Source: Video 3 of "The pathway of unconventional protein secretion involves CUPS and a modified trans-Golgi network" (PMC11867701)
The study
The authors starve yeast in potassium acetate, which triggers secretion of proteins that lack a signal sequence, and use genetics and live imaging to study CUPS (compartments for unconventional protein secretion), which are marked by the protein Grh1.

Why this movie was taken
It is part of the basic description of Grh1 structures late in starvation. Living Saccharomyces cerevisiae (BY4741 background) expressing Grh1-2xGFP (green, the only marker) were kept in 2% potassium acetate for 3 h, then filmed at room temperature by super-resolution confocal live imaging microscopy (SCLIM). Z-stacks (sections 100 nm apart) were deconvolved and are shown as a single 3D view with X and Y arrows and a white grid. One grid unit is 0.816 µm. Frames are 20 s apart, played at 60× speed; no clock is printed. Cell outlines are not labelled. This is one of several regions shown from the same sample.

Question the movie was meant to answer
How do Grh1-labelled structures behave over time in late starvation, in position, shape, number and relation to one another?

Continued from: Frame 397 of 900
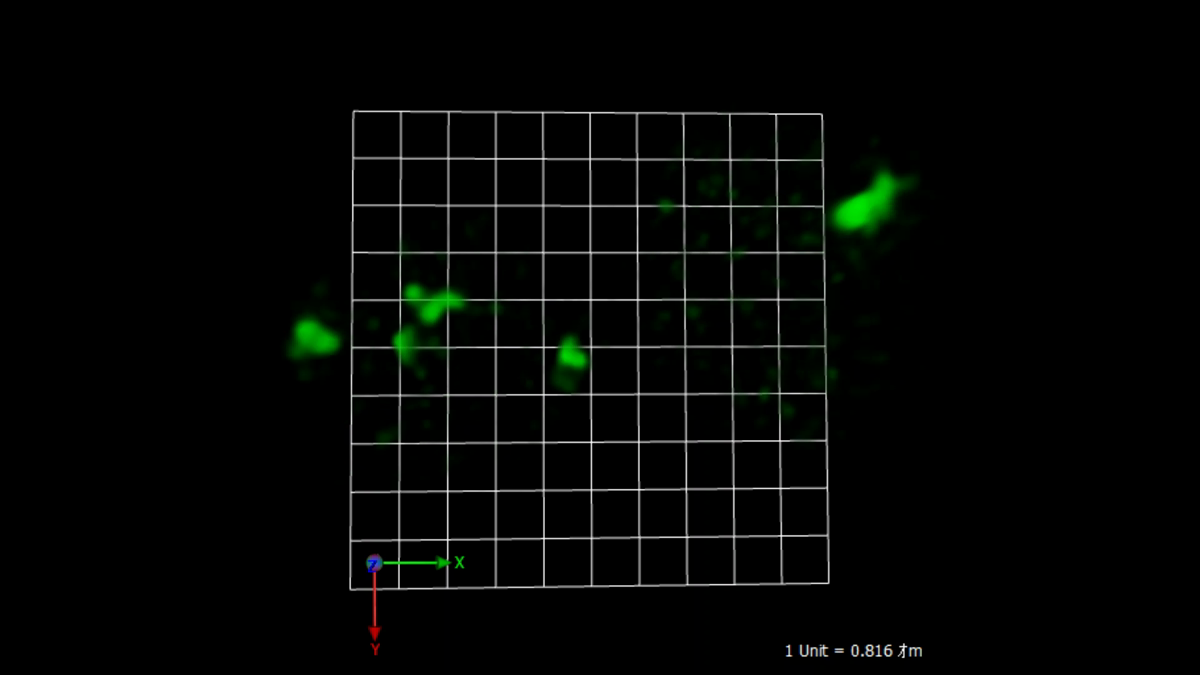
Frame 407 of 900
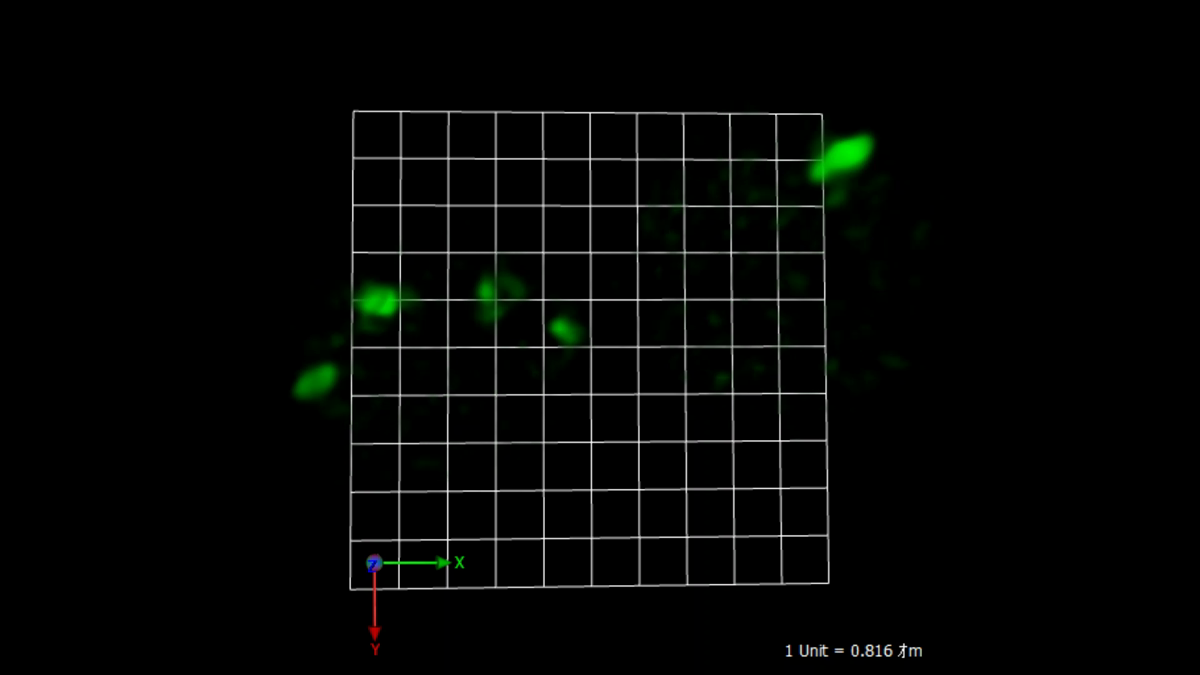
The left-hand CUPS take apart the branched Grh1 cluster within one 20 s step, which supports the idea of loosely tethered membranes rather than a stable fused compartment. The cluster, its round side lobe and the looser body beside it are replaced by a compact, two-banded body about 1 µm farther out and an open, ring-like one about 1 µm farther in. The cluster's membranes probably separated and regrouped in both directions, although the outer CUPS could instead have moved into the compact position. The ring, about 0.8 µm across with a Grh1-poor centre, could be a curved sheet or simply a loose circle of tubules and vesicles.

The innermost CUPS shifts about 0.5 µm and loses its dim base, perhaps to the ring or to depth.

The solitary CUPS moves about 0.9 µm along the speck-field margin, still bright and elongated. Its thin tail is gone, and a faint Grh1 patch lies beside it, possibly a shed fragment but too dim to establish fission.

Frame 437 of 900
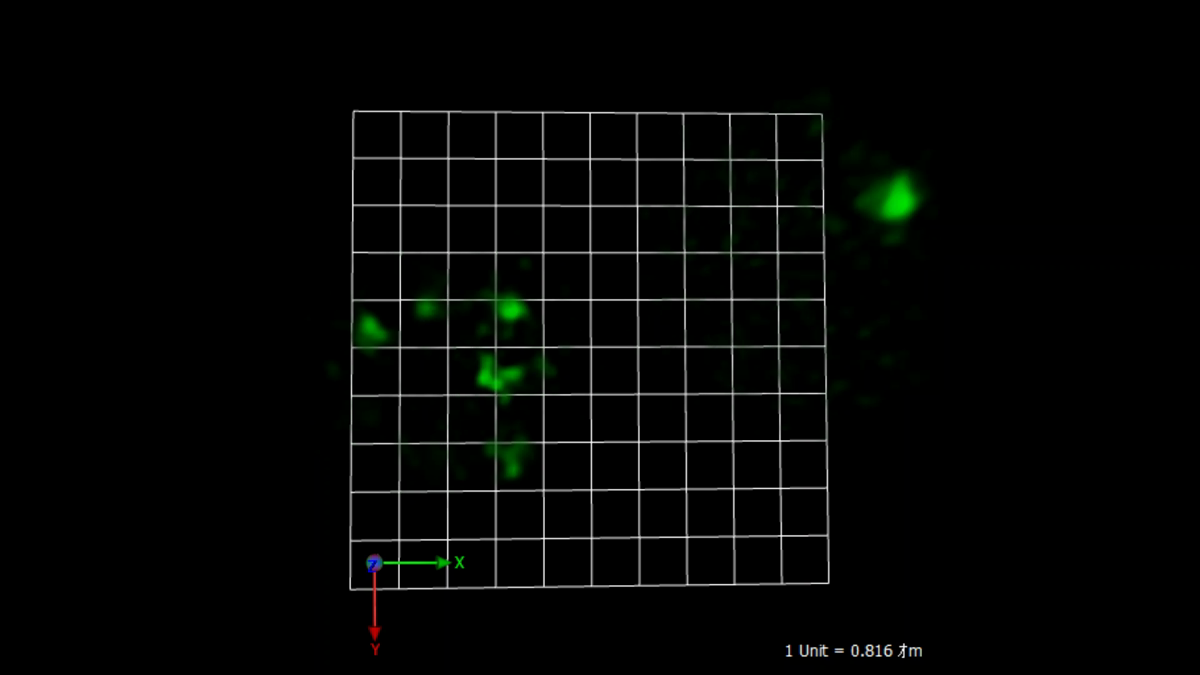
The CUPS that share a cell go through another round of loosening and regrouping, now in stages. First the compact two-banded body gives way to a lacy Grh1 mesh over 1 µm across, while the ring and innermost body are replaced by one wedge, probably by joining. Next the mesh becomes a chain of faint patches, the wedge thins to a dim strand, and the bright outer CUPS is replaced by a broader, dimmer one. Finally Grh1 re-concentrates on the side facing the neighbouring cell as a compact body and a branched one about 1.1 µm apart, with a looser cluster beyond and two smaller bodies on the opposite side. Tubules and vesicles that unpack, mix and re-tether would explain this, though depth could hide some. The cluster beyond re-forms along a stretch of the cell periphery that CUPS have occupied before.

The solitary CUPS dims to a core with faint arms, moves about 1.9 µm as two lobes, then about 1.7 µm outward, brightening and compacting. The faint patch I called a possible fragment was probably one such arm, since no separate body persists.

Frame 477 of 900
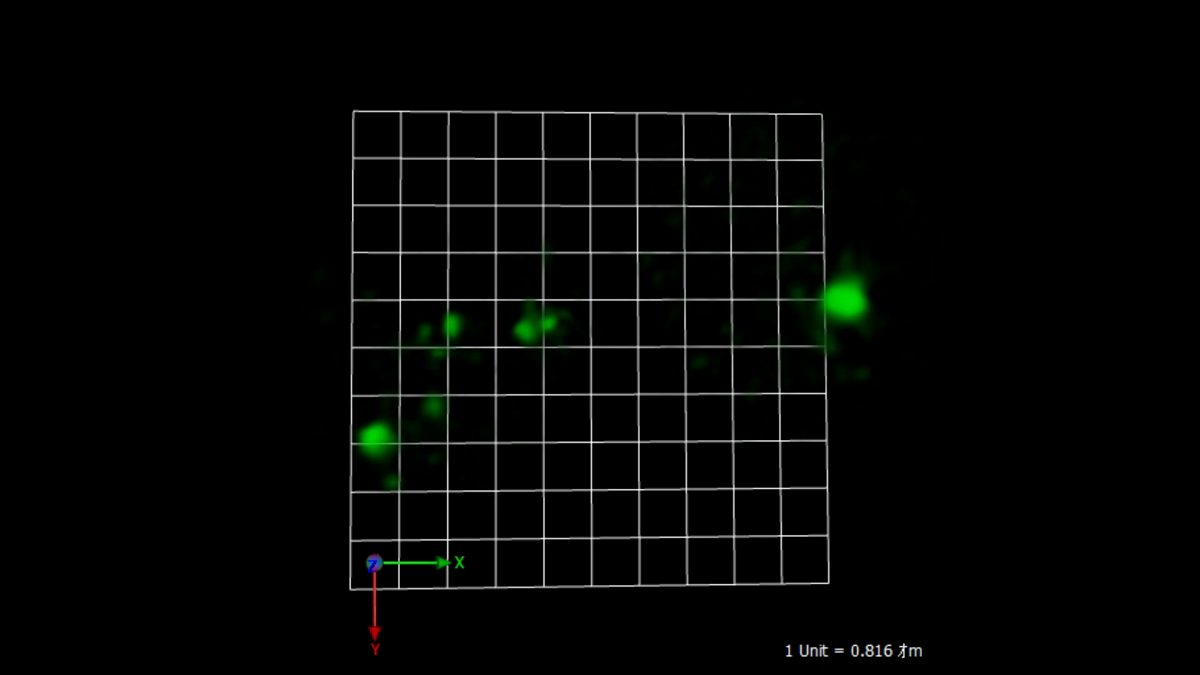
The CUPS that share a cell regroup while keeping two main Grh1 clusters separate. The compact and branched inner bodies give way to an open mesh midway between them, probably by joining. It contracts, becomes Y-shaped, then ends as two touching lobes 0.8 µm away. The looser cluster beyond them is replaced by a brighter body about 1.4 µm farther along the cell's side, perhaps the same one. This fades to patches, stretches into a rod about 1 µm long, and within 20 s compacts into a bright sphere. Packing of one tubule-vesicle cluster would explain this, since the sphere lies almost where the rod was. The dim outer CUPS gives way to small bodies about 1.7 µm inward, too far to link confidently.

The solitary CUPS travels about 2.3 µm along its margin, then 1.5 µm partly back, its steps shortening as it moves inward. It changes from an arc to two bands, then a bright, compact body. The volume's edge cuts it off midway, so apparent dimming there is not Grh1 loss.

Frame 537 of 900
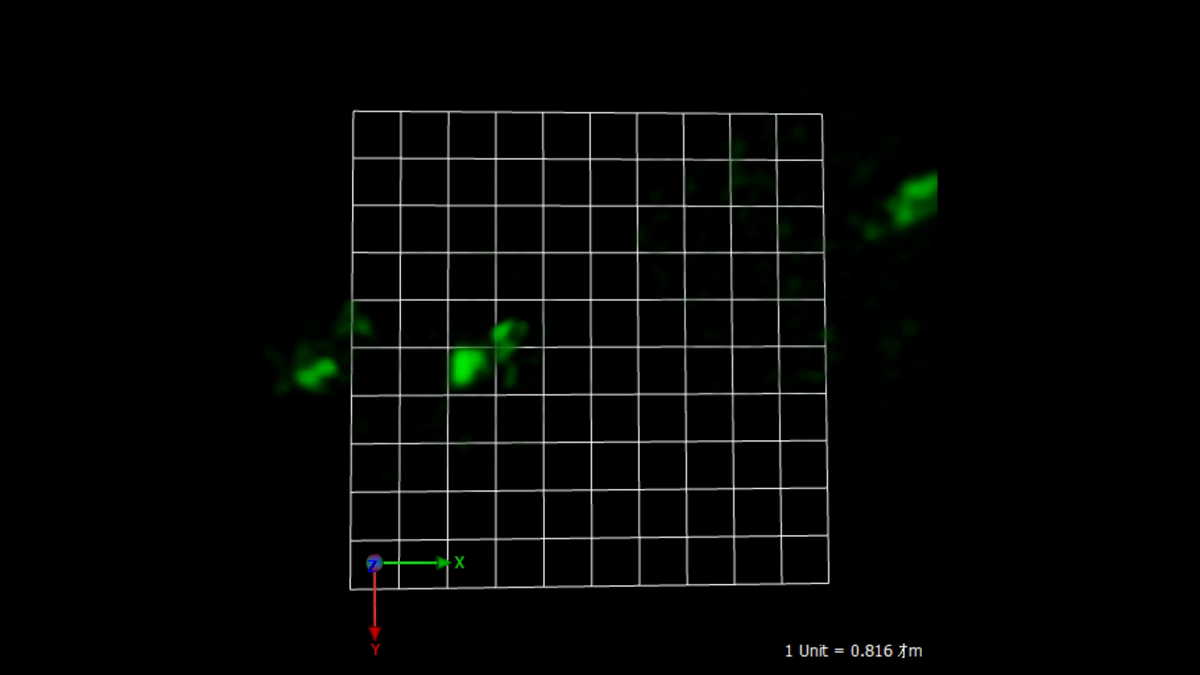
The inner CUPS, on the side facing the neighbouring cell, now hold together for about a minute, one of the steadier phases here. Two nearby Grh1 bodies brighten as the small bodies between them and the outer CUPS disappear, then give way to one lobed body, probably by joining. It shifts about 0.7 µm, stays nearly in place while extending arms, and thins to a T-shape. A compact, bright CUPS then appears nearer the cell's middle, where a dim strand lay 20 s earlier, about 0.9 µm from a branched body. Grh1 membrane may have condensed onto that strand or come from the T-shaped body or another depth.

The outer CUPS unpacks from its sphere into a curved rod, then a body with a tail over 1 µm away, an open arc and faint patches, before recompacting. The sphere was therefore a temporary packing state.

The solitary CUPS loosens nearly in place, then jumps about 3 µm from the cell's interior to its edge, becoming a rod and then a lobed body on its way partly back. This stop-and-go movement suggests intermittent pulling or release from confinement.

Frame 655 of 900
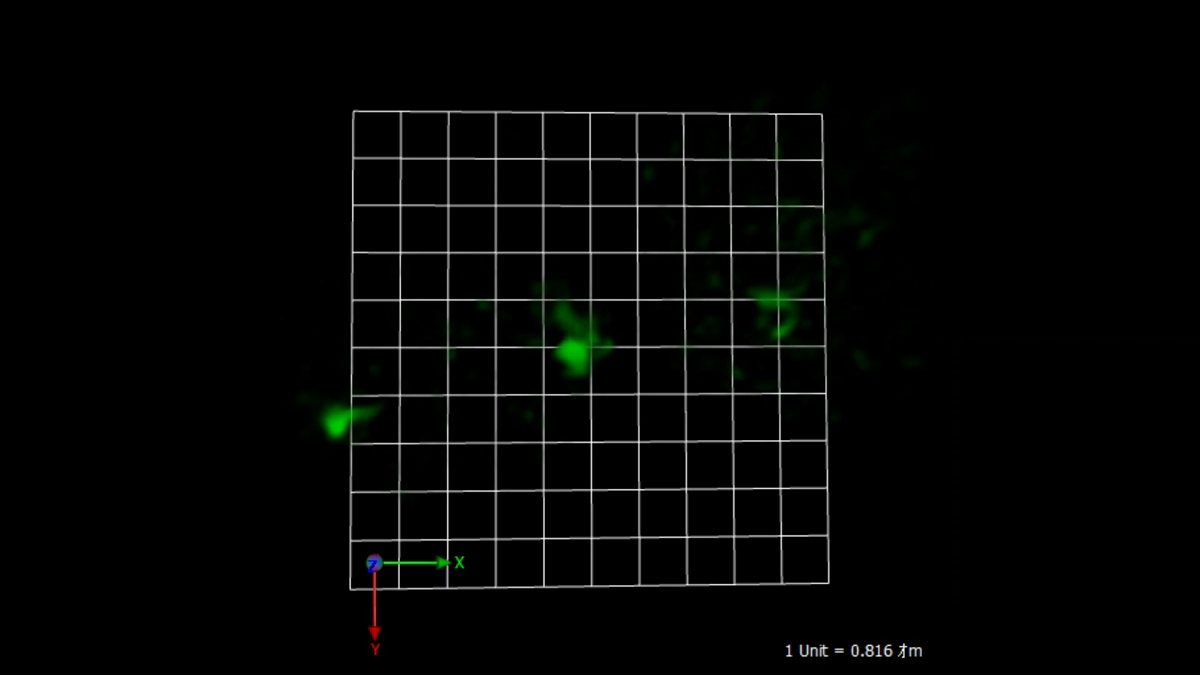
The CUPS that share a cell go from scattered to gathered, ending as two clusters at its opposite edges. Four Grh1 bodies first lie far apart, then three draw into a short row while the outermost is faint. One bright lobed body next holds most of the signal, then two compact bodies lie beside a dim outer patch, until one triangular inner body and a knobbly outer cluster about 1 µm wide hold most Grh1. Tethering of tubule-vesicle clusters would explain this. A small ring and a bright inner body then appear 2.2 µm apart; 20 s later only the bright body remains, and in the next view it extends a loose arm toward the ring's former place. Joining is possible, but the ring could have moved in depth. The outer cluster compacts, then grows a tail. The final pair lies 4.3 µm apart, within one cell-sized field of specks, so a shared cell is likely.

The solitary CUPS moves back and forth on one side of its cell in steps of about 0.7 to 2.3 µm, with no sign of slowing. The volume's edge cuts it down to a sliver in some views, so its near-disappearance there is not Grh1 loss. It then jumps about 1.9 µm inward and opens into dim arcs amid the specks.

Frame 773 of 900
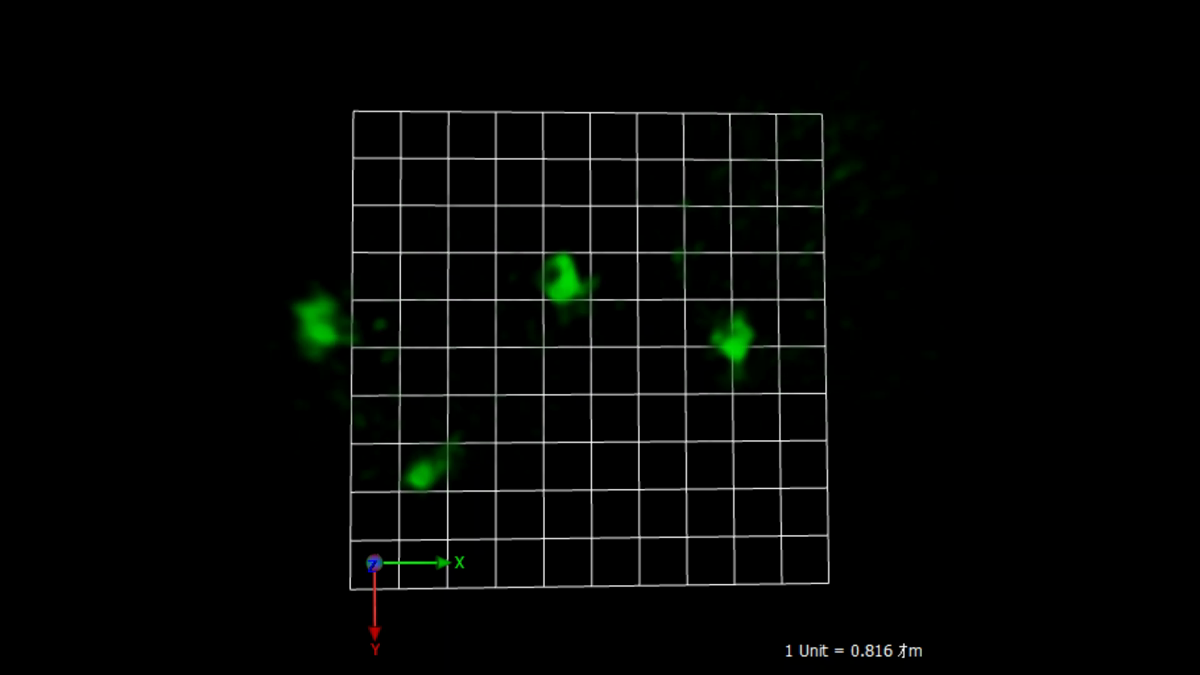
The CUPS that share a cell now differ clearly in mobility. The inner one stays at the edge facing the neighbouring cell for over two minutes, shifting by no more than about 0.6 µm per step while it compacts, sprouts arms and recompacts, so its membranes remodel almost in place. It then fades to two dim patches and is later seen as a bright ring, probably Grh1 membrane re-condensing around a Grh1-poor centre. The outer CUPS and a small neighbour are replaced by one body between them, which fits joining. It opens into facing arcs, loosens, nearly disappears for about 40 s, then returns bright and two-lobed, so its Grh1 had unpacked or moved in depth rather than been lost. A small body condenses where faint patches lay, then vanishes as the outer CUPS enlarges and brightens, which again fits joining. Within 20 s two bodies lie about 3.1 µm apart on either side of that position, suggesting fission, although the lower one could have grown from a faint patch nearby.

The solitary CUPS moves by 0.8 to 3.8 µm between views and visits opposite edges of its cell. It is missing from one view and only a sliver at the volume's edge in the next, before returning dimmer. It may have left the imaged volume or briefly dispersed, so I cannot assume one continuously cohesive body; two CUPS alternating in view is possible.

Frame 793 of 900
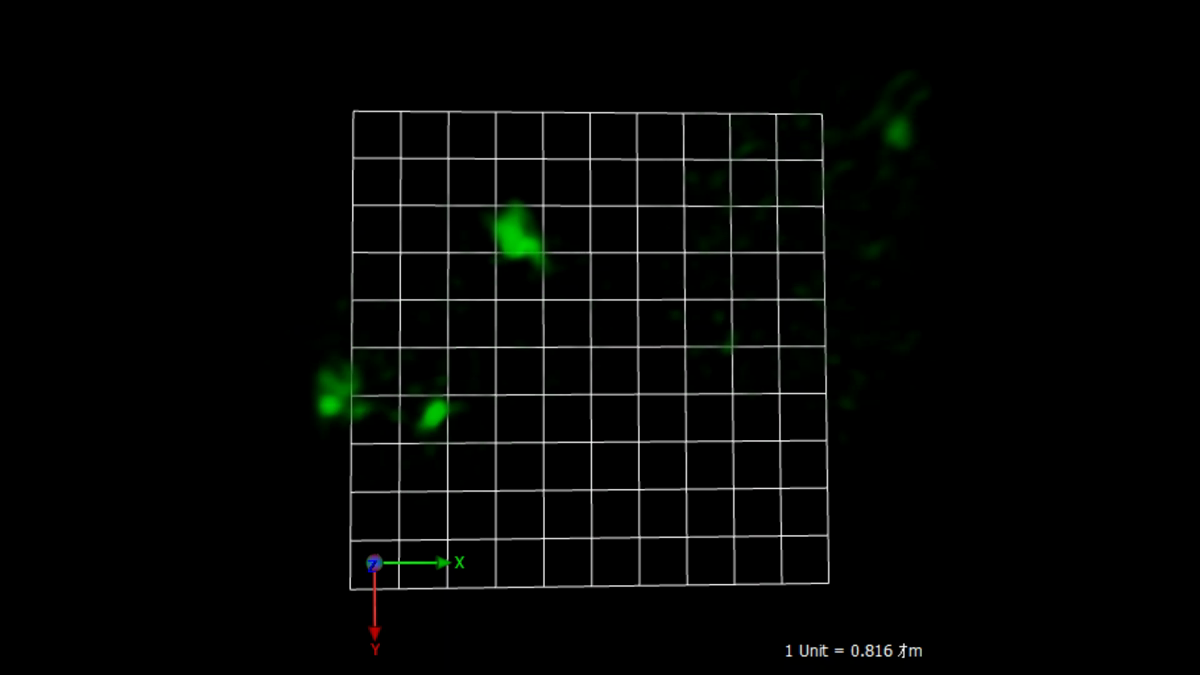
The left-hand CUPS again unpack and repack, and the split I suggested does not last. Within 20 s the lower body disappears, while the outer CUPS compacts into a sphere about 0.9 µm away beside a lacy patch of dim Grh1. In the next step the sphere loosens into a dim cluster with a bright spot at its base, and a compact body appears about 1 µm from the patch, with faint Grh1 between the two. Loose tubules and vesicles probably condensed there, some perhaps shed from the sphere, although depth could contribute.

The inner CUPS turns from a ring into a smaller triangle almost in place, so the ring was a passing shape here. It then shifts about 0.9 µm and becomes larger and brighter, by unfolding, rising in depth or gaining Grh1.

The solitary CUPS moves about 2.9 µm as two lobes, then a dim body appears about 3.6 µm beyond, at the far side of the speck field. If it is the same CUPS, it has crossed most of a cell's width; a second one coming into view is equally possible.

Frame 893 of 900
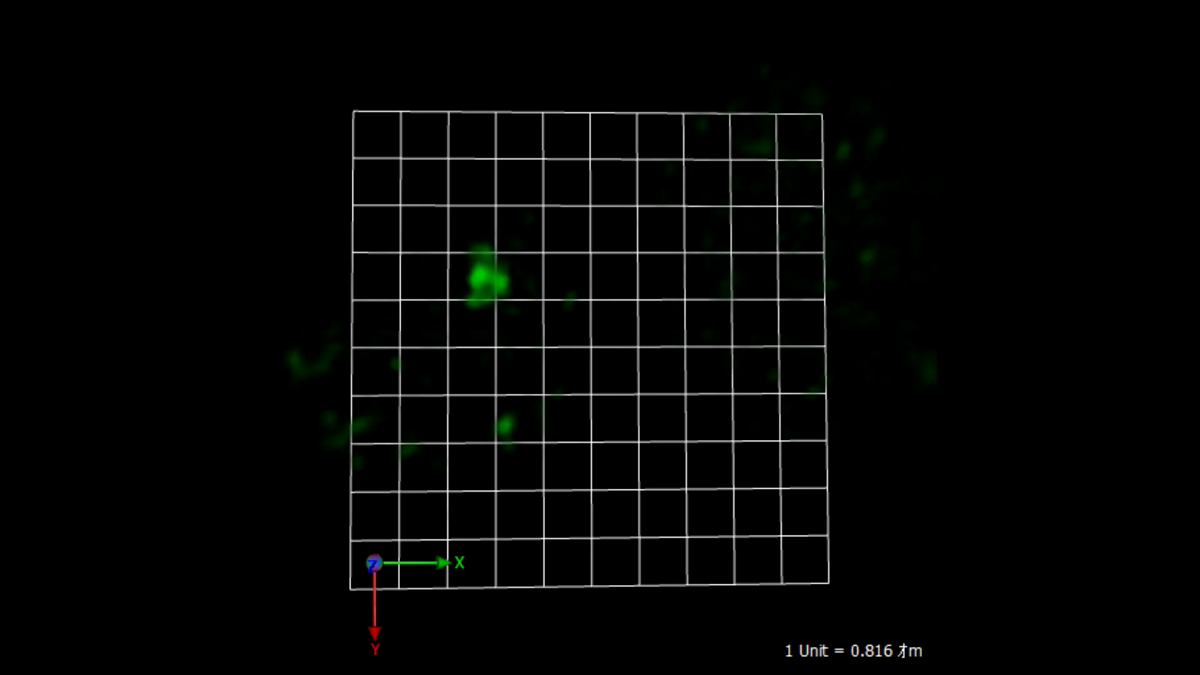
The CUPS end the movie still remodelling, with one compact cluster left bright. The outer CUPS first enlarges and grows a tail as the small body near it disappears, probably by joining. It then compacts and moves about 1.7 µm in several steps, shrinks, and gives way to faint patches, as if its tubules and vesicles had come apart; sinking in depth could also hide it.

The inner CUPS lengthens, becomes a small, compact body and fades to a dim patch, then two bodies 1.0 to 1.3 µm apart are seen. Later one brighter body remains, ending as several lobes around a Grh1-poor centre. Joining is likely, though the small body now below it could be the other half.

The solitary CUPS brightens about 1.7 µm from its last position, thins to a dim streak and is missing for about a minute. A bright lobed body then reappears inside its cell and is gone 20 s later. Movement in depth, or rapid packing and unpacking, fits this better than loss of Grh1, but I can no longer follow one lasting body. The dim specks of both cells have faded to roughly half since the start, as photobleaching would do, so faint Grh1 may now escape notice; the bright inner CUPS shows that bleaching alone does not explain the losses. Over the whole movie, the cell with several CUPS shows one to six Grh1 bodies, usually two to four, with no trend toward one.

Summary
Starved yeast gather Grh1 into CUPS, which earlier work showed to be clusters of tubules and vesicles implicated in exporting proteins without a signal sequence [PMC4868542]. The movie covers 91 time points, about 30 min. Dim specks outline two neighbouring cells about 5 µm wide, one holding several CUPS and the other a single main one. At the start three bright CUPS and a dimmer one are already present, so formation itself is not seen. In the first cell the CUPS move apart, change shape and probably exchange membrane: up to six bodies are visible at 5.7 min (frame 171), most Grh1 lies in one lobed body a minute later (frame 199), and it then disperses again. Around 13 min (frames 397-407) a branched cluster appears and is gone one 20 s step later. Inner CUPS stay nearly in place for one to two minutes near frames 497-527 and 675-743. The solitary CUPS moves a median of 1.3 µm per step and up to 3.8 µm, and appears only intermittently after 27 min. At 29.7 min (frame 893) one lobed cluster remains bright while the others are faint. Reversible tethering of small membranes fits this best; GFP shows neither cargo nor secretion.

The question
In late starvation, these Grh1 structures are mobile and continually remodelled. The movie answers clearly for shape: compact, rod-like, branched, ring-like and lobed forms replace one another (frames 153, 397, 537, 893). For position, the CUPS roam widely but stay within their own cell, the solitary one using both edge and interior (frames 199-259); steps of 1 to 3 µm in 20 s make identities uncertain. In another region of the same sample, CUPS typically shift only 0.1 to 0.3 µm per 20 s (Video 1), so this mobility is not shared by every late CUPS. For number, one cell shows one to six bodies, usually two to four, with no trend toward one; the other usually shows one. Relations are answered only partly. Frames 397-407, 635-655 and 753-793 suggest joining and splitting, but overlap, tethering, movement in depth or movement during the stack could look the same.

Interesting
1. CUPS unpack and repack within 20 s (frames 397-407, 477), while the total Grh1 signal in their cell changes by only about 16% in a typical step, which favours redistribution over loss. Weak, reversible tethers could hold separate membranes together, perhaps through Grh1, which can form condensates under stress-mimicking conditions [PMC12590341]. I am fairly sure of the shape changes, but not of the mechanism. Photoconverting Grh1 in one CUPS, with imaging every second or faster, would show whether its membrane passes to neighbours.

2. The solitary CUPS jumps up to 3.8 µm, then lingers or returns (frames 131-141, 507, 675). It could be pulled intermittently, or stirred within a cytoplasm crowded by the vacuole. Confidence is moderate at best, since two CUPS may alternate in view and the volume's edge clips the cell later (frames 565, 585). Faster imaging of a wider volume with vacuole and cell-surface markers, plus latrunculin or nocodazole, would test this.

3. Grh1 sometimes encircles a Grh1-poor centre for a step or two (frames 153, 407, 773). This could be a curved sheet, a wrapped organelle or a chance loop of tubules; saccule-engulfed CUPS seen by electron microscopy averaged about 200 nm [PMC4868542], smaller than these rings. The shapes are visible, but their meaning is a guess. Correlative electron microscopy and two-colour imaging with membrane and cargo markers would distinguish these.

